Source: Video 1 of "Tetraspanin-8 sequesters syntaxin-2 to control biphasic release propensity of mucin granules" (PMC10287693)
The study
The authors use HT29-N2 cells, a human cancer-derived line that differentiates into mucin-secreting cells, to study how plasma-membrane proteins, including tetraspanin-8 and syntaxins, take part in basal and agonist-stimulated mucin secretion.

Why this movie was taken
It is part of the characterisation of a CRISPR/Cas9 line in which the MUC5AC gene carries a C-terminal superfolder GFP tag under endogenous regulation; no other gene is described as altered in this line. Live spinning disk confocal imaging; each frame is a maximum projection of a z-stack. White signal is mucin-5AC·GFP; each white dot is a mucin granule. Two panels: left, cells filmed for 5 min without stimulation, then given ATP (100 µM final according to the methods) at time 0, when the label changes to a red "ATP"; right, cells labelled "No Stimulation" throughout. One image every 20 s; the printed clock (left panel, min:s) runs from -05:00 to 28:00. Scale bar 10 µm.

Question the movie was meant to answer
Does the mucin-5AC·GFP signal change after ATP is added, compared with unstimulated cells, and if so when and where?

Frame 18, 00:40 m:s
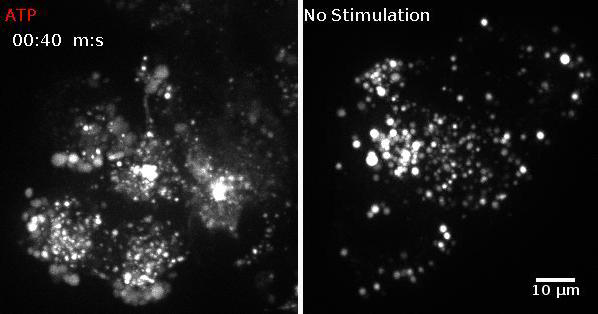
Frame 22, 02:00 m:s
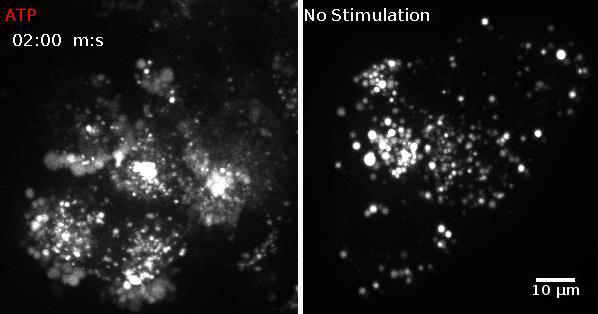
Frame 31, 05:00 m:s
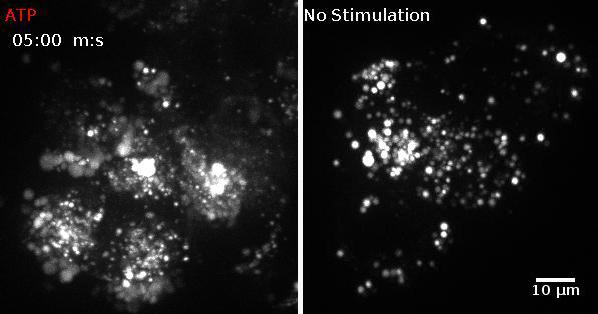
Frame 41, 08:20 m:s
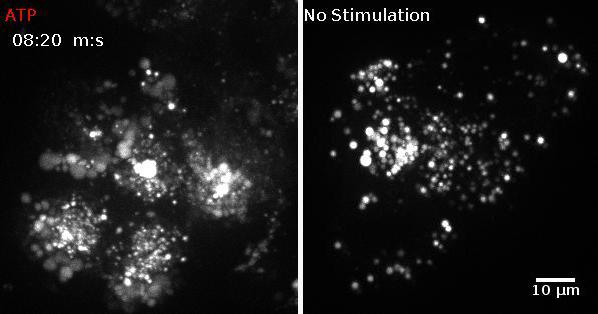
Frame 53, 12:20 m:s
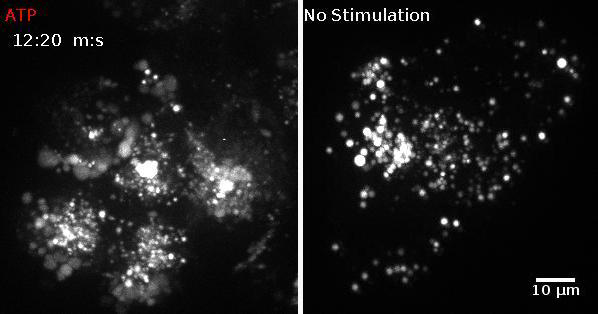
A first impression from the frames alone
Released-looking mucin stays as separate round bodies that dim without spreading or merging. Seen: from 00:40 soft bodies about 2-4 µm across surround the granule clusters. For 27 min they keep their lobes, outlines and places while losing much of their brightness. Known: freely hydrating mucin should keep expanding, anneal with neighbouring gel and lose its outline. Inference: each body may sit in a bounded space, such as a fused granule with a narrow, persistent pore, a membrane pocket or a vacuole swollen inside the cell. Mucin or a cleaved GFP fragment could then leak out slowly. If so, many 'plumes' are stalled, incompletely emptied granules.

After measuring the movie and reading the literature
Two released-looking mucin blobs fade without growing
After ATP, mucin appears within about 40 seconds as separate soft blobs at the cell edge; in the only two blobs that could be followed cleanly, both on one cell, light later fell by about 40% at nearly constant size, but other released mucin merged, and the movie cannot show whether any blob is still inside a membrane.

The deciding tests, a membrane dye, an impermeant extracellular dye, a bath pH step and photobleaching exchange, cannot be done on this movie, so the first reader's stalled-granule idea can be neither shown nor excluded here.

Mucin is stored condensed in granules about 1 um wide and swells on release. The first reader saw that released-looking mucin remains as round bodies that dim without spreading or merging.

The event is real and locked to ATP. The left panel is flat for 5 min, jumps at frame 18 and peaks near frame 22, while the unstimulated panel barely changes. Bodies reach about 2-4.5 um. Only two of eight bodies tried, both on the lower-left cell, could be followed cleanly. Over frames 36-100 their brightness fell 46% and 37% while radius changed 5% and 1%. A simulated body dimmed by swelling was read by the same fit as 20% wider, and a fade-only body as constant. In these two bodies and this period, light was lost rather than spread.

Several measurements go against the general claim. Body A grew 21% in diameter from frame 18, so swelling may explain much of its earlier dimming, and the less reliable body B kept growing to about frame 53. The upper-left row fused, a streak formed, and the lower cell's bodies blended into a cloud. Spot contrast inside the two lower cells fell 19% and 28% after ATP, so bleaching may contribute; from frame 41 the fall was 5% in the cell carrying A and D. The 59% fall in newly lit pixels includes movement out of a fixed mask.

In the other two secretion movies the appearance partly repeats: rounded material rises above the apical surface in side view, and one large KO body persists in top view, although much material there is irregular. Constant-size fading could not be measured in either.

The simplest reading is that granules become cohesive gel globules that reach a swelling limit, stick to the cell and slowly shed mucin. In this cell line secreted MUC5AC is already reported to coat the surface as a sticky film; the bath lacks bicarbonate, said to be needed for unfolding; and mucin reaches the supernatant within 30 min. Attachment and shedding are inferred.

Fig. 2h,i shows such material as release events without measuring it. The methods conflict with the movie on frame interval and imply 10 mM ATP. What is left as new is small: two discrete globules that fade without widening.

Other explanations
1. Fused granules with a persistent pore, or membrane pockets, leaking mucin (the first reader's idea; about 13%). For: round, sharp-edged, constant late size while dimming, some neighbours distinct. Against: growth to 2-4.5 um within 20-60 s, often outside the earlier granule footprint, and apical domes in side view; merging in other cells. A bleb or large pocket is not excluded.
2. Swollen intracellular vacuoles (about 5%). For: large bodies also near the base in side view; no cell outline is visible. Against: apical domes, and the authors describe secreted mucin as much dimmer than granules. Basal bodies could be basal or lateral release.
3. Fading mostly from photobleaching, focus or display (about 20%). For: spot contrast in the lower cells fell up to 28-30% after ATP; maximum projection; unknown 8-bit scaling. Against: no fall in the panel mean in 5 min before ATP; spots in the same cell as A and D fell only 5% from frames 41-48 against 37-46% for the bodies from frame 36. The right panel may differ in exposure and is a weak control.
4. Dilution by swelling: probably explains part of A's early dimming; disfavoured for A and D after frame 36 by the injection test.
5. Loss of a cleaved GFP fragment from a stable gel: not separable; dot blots do not resolve size.

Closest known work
Nearest opened: PMC3667631 (passages read). Same cell line; secreted MUC5AC expands and coats the cell surface as a sticky film after 2 h of PMA, fixed cells. Same: released mucin stays on the cells. Left as new: live, discrete globules, two of which fade without widening.
PMC3776272 (passages read): review; granules about 1 um, rapid hydration, bicarbonate needed for unfolding. No persistent bodies described in what was read.
PMC10287693 (source; passages and figures): shows such bodies as release events, not measured.
PMC6167051 (passages read): same cells, baseline secretion; nothing on persistent bodies found.
Abstract openings only: PMC4359923, fused lamellar bodies need actomyosin compression to extrude cargo, closest to the retained-granule reading; PMC6166140, Weibel-Palade bodies release a subset of cargo; PMC6557626, restricted fusion pores slow peptide release in beta cells.

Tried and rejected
Automatic fits of eight bodies: six drifted, jumped or sat in crowds and were dropped for the long-term claim; their contrary trends are listed under the observation. Dilution by swelling: disfavoured for A and D after frame 36 only. Bleaching as sole cause: disfavoured, not excluded. Cell outline from dim background: too faint to place bodies inside or outside. A and D step correlation 0.15-0.17: near fit jitter, uninformative on attachment. Height profile in Video 2: dominated by stack drift. KO body area in Video 3: saturated, uninformative. Nine searches of titles and abstracts found no study of discrete, fading mucin bodies after exocytosis; that is a limited search.

